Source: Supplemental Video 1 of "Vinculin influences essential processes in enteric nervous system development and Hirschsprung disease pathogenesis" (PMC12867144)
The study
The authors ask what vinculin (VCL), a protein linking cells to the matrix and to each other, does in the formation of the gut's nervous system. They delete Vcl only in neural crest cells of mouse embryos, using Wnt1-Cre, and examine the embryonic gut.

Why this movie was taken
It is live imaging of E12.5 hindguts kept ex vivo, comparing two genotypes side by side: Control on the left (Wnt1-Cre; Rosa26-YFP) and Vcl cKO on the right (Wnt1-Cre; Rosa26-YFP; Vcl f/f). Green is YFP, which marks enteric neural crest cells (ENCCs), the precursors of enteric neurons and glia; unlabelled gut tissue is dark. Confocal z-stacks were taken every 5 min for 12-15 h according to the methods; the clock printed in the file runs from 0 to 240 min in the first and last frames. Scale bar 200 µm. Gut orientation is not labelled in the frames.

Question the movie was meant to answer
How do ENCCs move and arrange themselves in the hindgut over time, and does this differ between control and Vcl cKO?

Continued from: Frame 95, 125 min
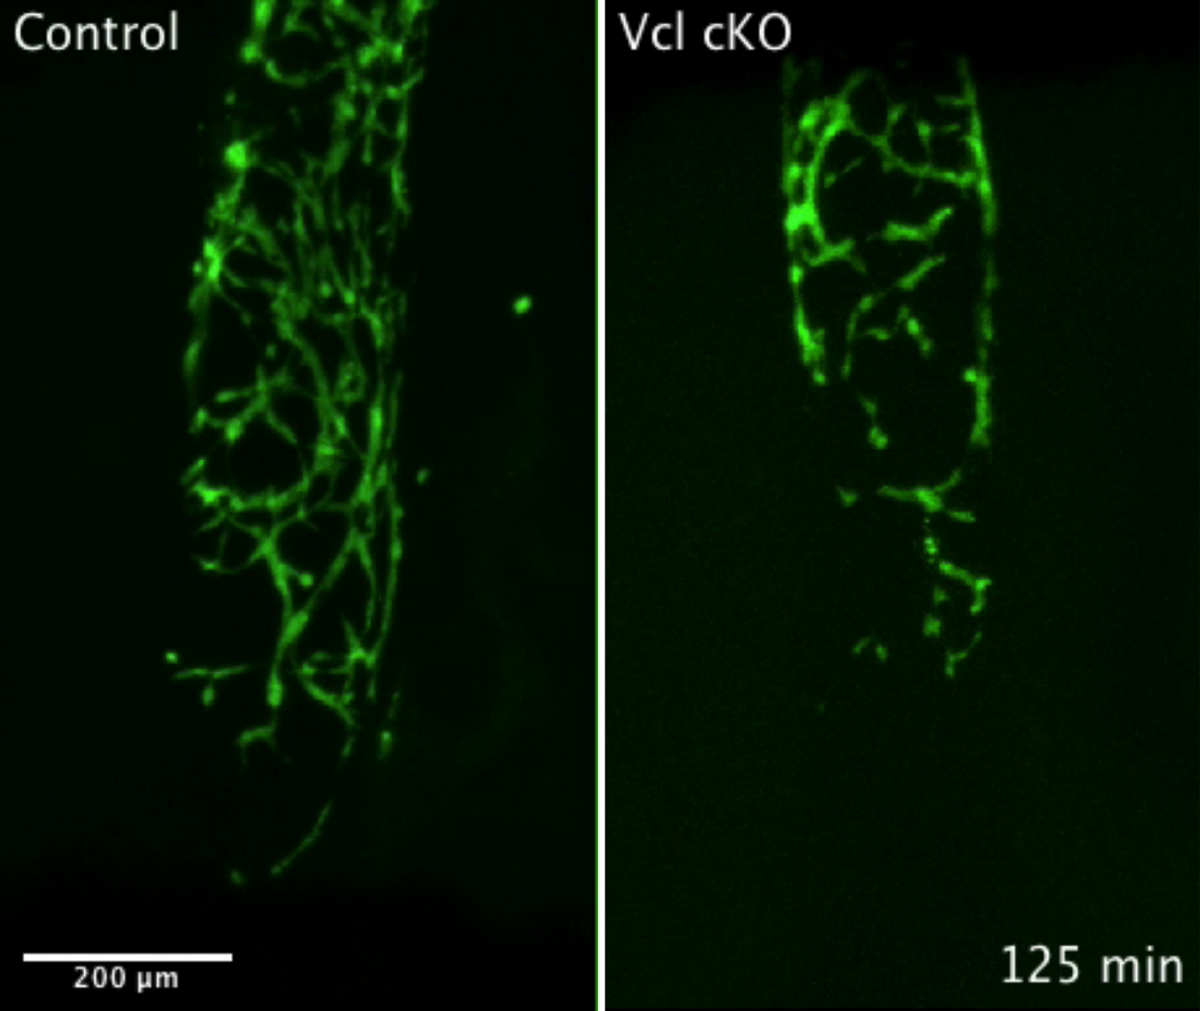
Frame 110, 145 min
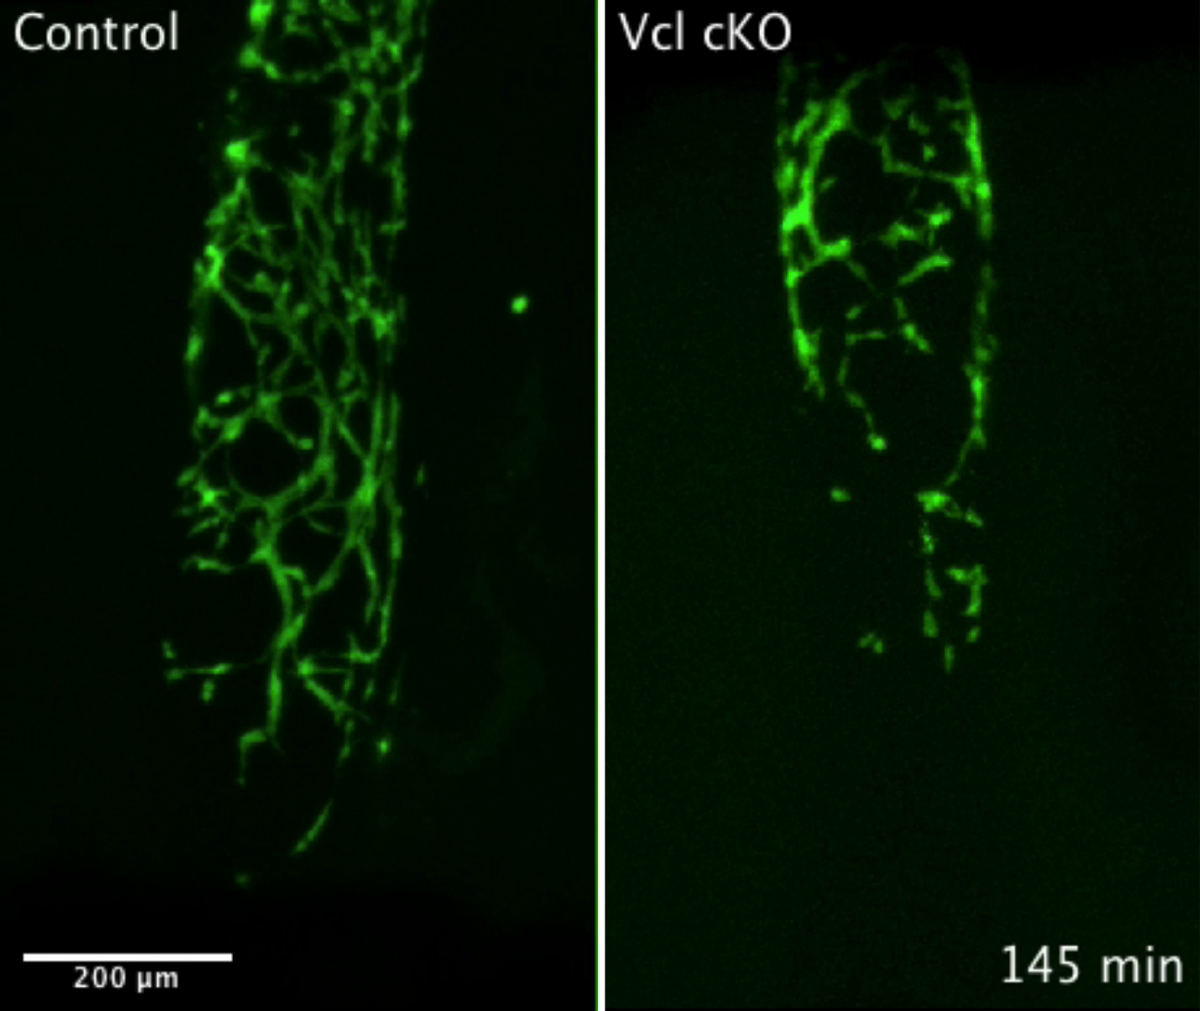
Vcl cKO cells re-establish a link they had just lost: a fine strand bridges the wall gap behind the leading chain by about 135 min and still holds at 145. Deeper in, the curved strand leaves the oblique cell behind it but joins a neighbour sideways and the knob-ended cell ahead, and the two isolated bodies beside the front touch again by 145. Losses are therefore not general; they concentrate at the front. There, the leading chain's side arm shortens and the foremost pieces separate into short, beaded bodies without advancing. The front half of the mutant population now lies in about twice as many separate pieces as at 100 min. Retraction of thin processes or weakly held contacts could produce this, and without a membrane or death marker, cell fragmentation remains possible.

Control cells keep moving forward, as the central front's side arm, now directed along the gut, extends roughly another 25 µm. Behind it, crowded parallel strands open into rounder, still-connected loops. The lone cell ahead pulls its leading end back about 20–25 µm and becomes shorter and thicker, so controls also retract when isolated. In other mouse explants, solitary crest cells wander randomly and hardly advance (PMC4101823).

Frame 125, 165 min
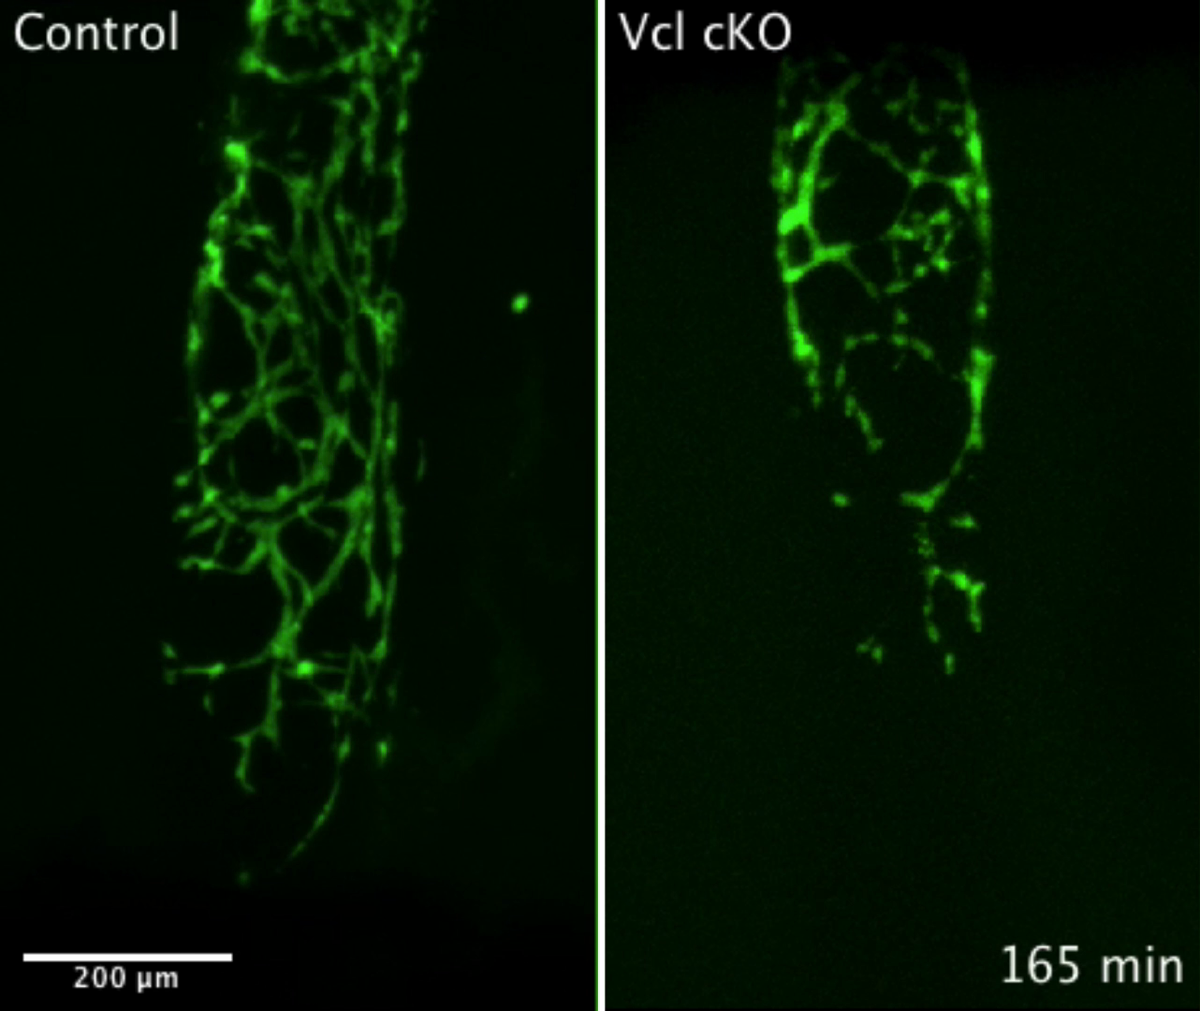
Vcl cKO cells are now consolidating contacts behind the front while the front itself stays fragmented and stalled. A strand from one wall joins a cross-strand to the opposite wall, so the rear network spans the gut, and scattered cells between them cluster into a small meshwork. The wall link re-formed by 135 min persists, so mutant contacts can last at least 30 minutes. Ahead of it, the leading chain's side branch detaches and its process forward breaks into fine specks. A slender piece near the tip reconnects to the hooked cell behind it, yet the tip makes no measurable advance. Retraction or loss of a thin process fits the specks; cell debris is also possible.

Control cells also reconnect without much advance. The detached sideways arm rejoins the central strand more firmly, and the lone cell draws out into a thin, curved process that now appears to meet the strand behind. Control cells at the edge therefore probably regain network contact more readily, whether through stronger adhesion or simply because more neighbours lie within reach.

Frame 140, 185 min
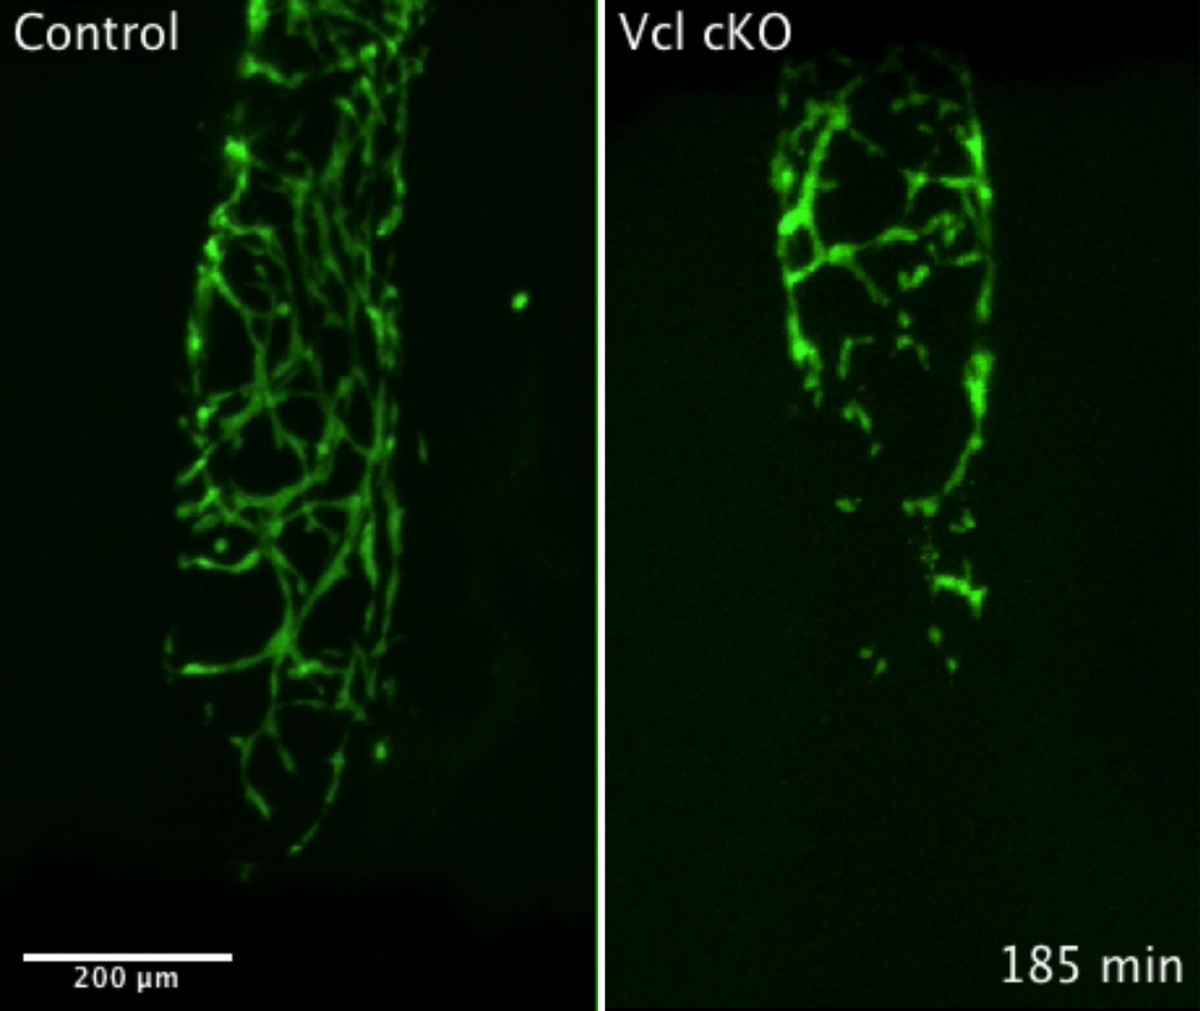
Vcl cKO cells rearrange how their rear network spans the gut. The oblique strand crossing from one wall opens, but just ahead of it cells of the loose meshwork line up into a thicker bridge reaching toward the opposite wall. The consolidation I described at 165 min was therefore partly a change of partners. Farther forward, contacts keep failing: the curved strand splits into short pieces and the oblique cell beside it shortens. The wall link to the leading chain still holds, now for about 50 minutes, and thickens. At the front, the slender piece parts from the hooked cell and rounds into a compact body, the two isolated bodies separate again, and the tip gains nothing. Probably protrusions retract before their adhesions mature, though too few neighbours or cell damage could also explain this.

Control cells extend while staying attached. The central side arm gains about 25 µm and a second branch sprouts from its fork, while the sideways arm thickens. The formerly lone cell's process also thickens and stays near or joined to the network. The small body beyond it spreads slightly without losing signal or moving, so it is probably a separate isolated cell.

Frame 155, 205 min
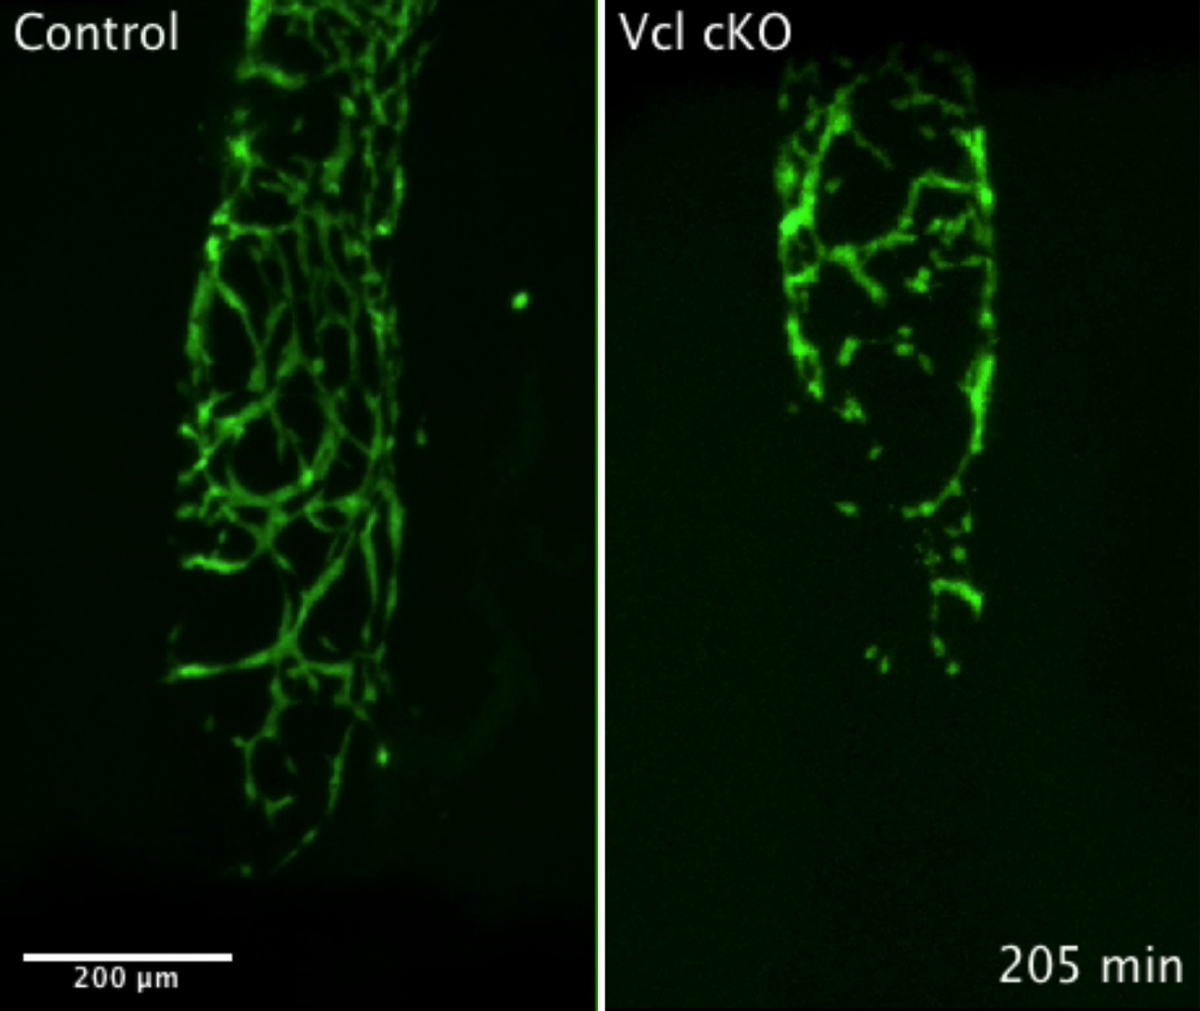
Vcl cKO cells switch partners again. Behind the front, a process from one wall lengthens and meets the strand reaching from the opposite wall, so the rear network still spans the gut by a new and stronger route, while the meshwork cells that carried the bridge at 185 min drop out of line. Isolated cells deeper in stay short and become more compact. At the front, a thin process now extends from the hooked piece toward the two foremost bodies, which draw together, yet the tip makes no headway relative to the chain behind. Mutant cells therefore still protrude and make contact, but this reach yields no net migration, as expected if new adhesions transmit traction poorly; low cell density remains an alternative.

Control cells lose a contact too: one of two strands tying the front fork to the network thins and opens, but the other holds, showing the redundancy of a dense network. The fork's side arm hooks toward its neighbouring branch, nearly closing a loop. The formerly lone cell's process extends about 10 µm toward the small separate body beyond it, which brightens and begins to spread.

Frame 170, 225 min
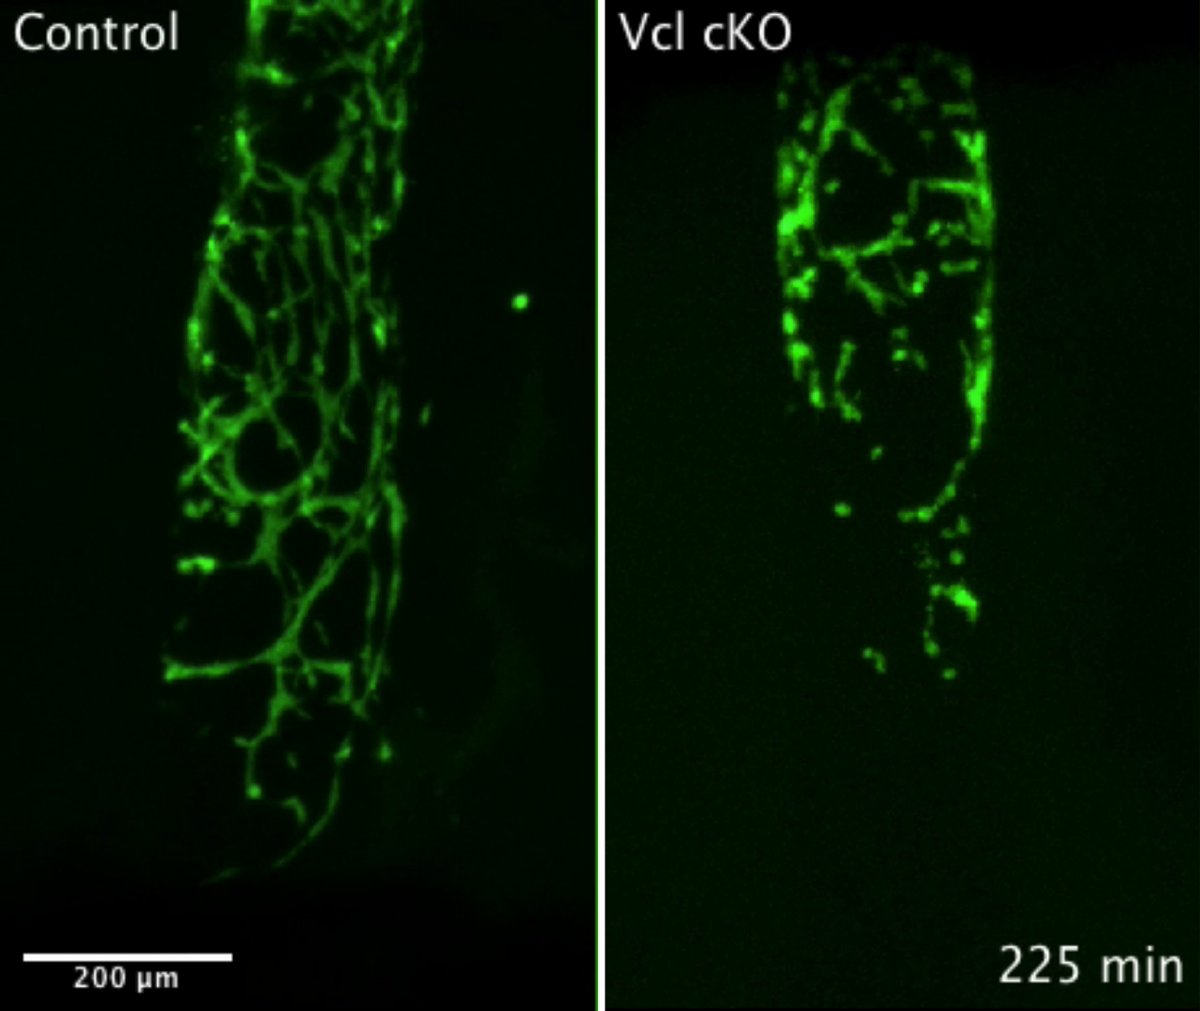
Vcl cKO cells lose cohesion again, now well behind the front. Along one wall a nearly continuous chain separates into compact bodies, and the bridge that spanned the gut at 205 min thins at its bend to roughly half its signal, though a weak connection remains. Two cells beside that wall do lengthen toward each other, and the link behind the leading chain still holds, about 90 minutes after re-forming, though thin and beaded. At the front the hooked cell compacts, the process ahead of it stays beaded, the two isolated bodies join once more, and the tip does not advance. Retraction without firm anchorage would fit, but rounding before division or cell stress could too.

Control cells also break contacts: the hooked end of the front side arm detaches instead of closing its loop, and the formerly lone cell's tie to the strand behind thins almost to nothing while its leading process gains less than 10 µm. The separate cell beyond it stretches out and shifts about 25 µm away from it while dimming, perhaps migrating out of the imaged depth. Behind them, one loop tightens into a rounder, unbroken ring, and fine processes partly refill the gap behind the fork. Controls therefore do not avoid breakage; their main network stays connected despite it.

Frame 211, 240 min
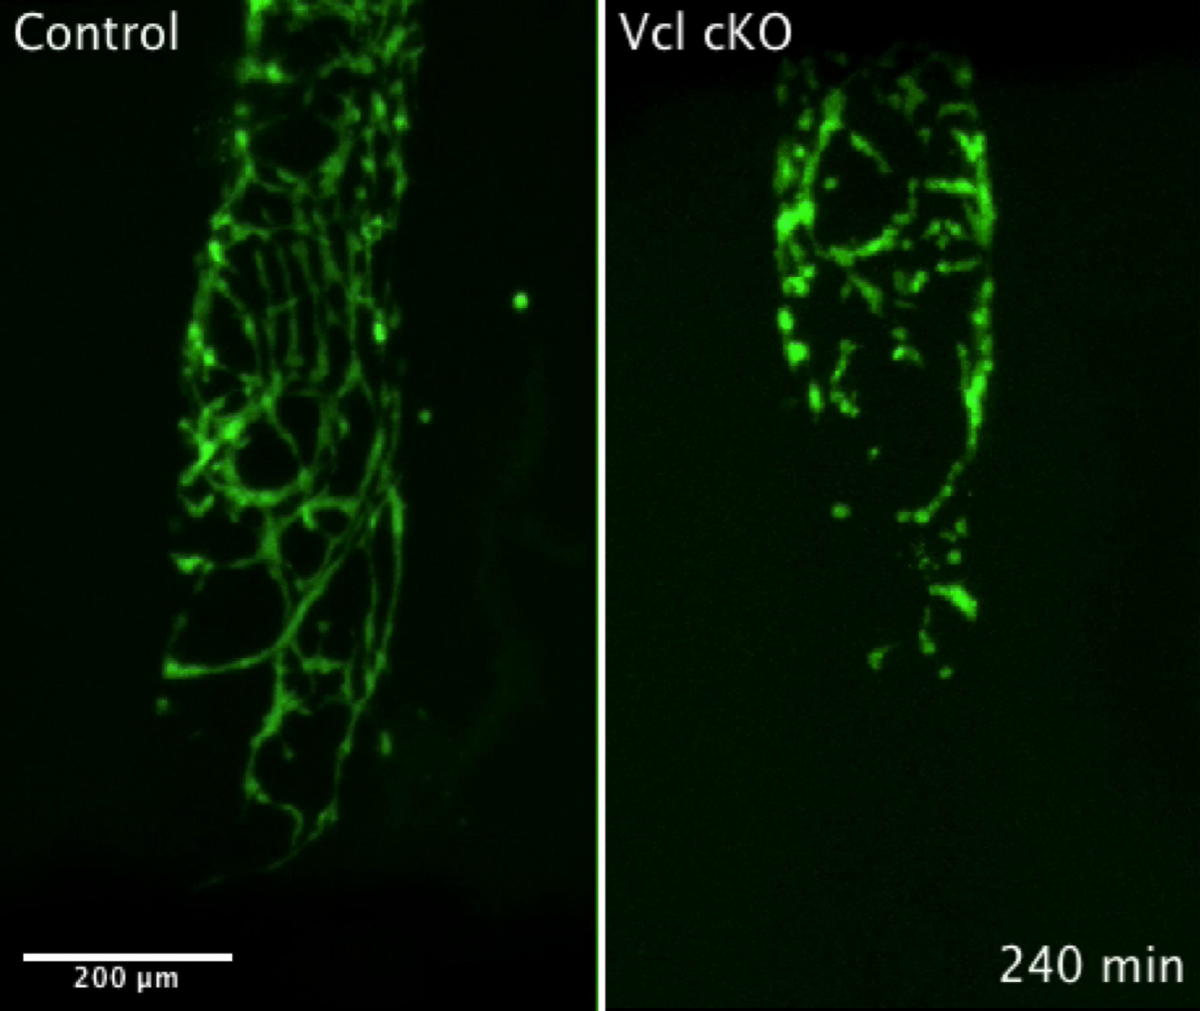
Control cells at the wavefront turn separate processes into a closed network. The detached hook I described at 225 min now bridges the side arm and the formerly lone cell's process, and that process rejoins the strand behind. Together they enclose a large loop, so the earlier breaks were temporary. The lone cell's leading end gains only about 5 µm and the separate cell beyond it fades almost from view, so the change is mainly in connectivity.

Vcl cKO cells lose more contacts than they gain. Two oblique strands separate from their partners and a gap opens in one wall chain, although the link to the leading chain persists. At the front, the hooked cell compacts, its forward process shortens and the tip does not advance. The mutant tip's advance was nearly complete by about 110 min, and about 35 of its 85 µm was displacement shared with the chain behind. Over four hours protrusion and contact thus survive without vinculin, but sustained cohesion and advance look poor. Weak force transmission at cadherin and integrin adhesions is a probable cause; low cell number, stage or tissue condition could contribute, with one gut shown per genotype.

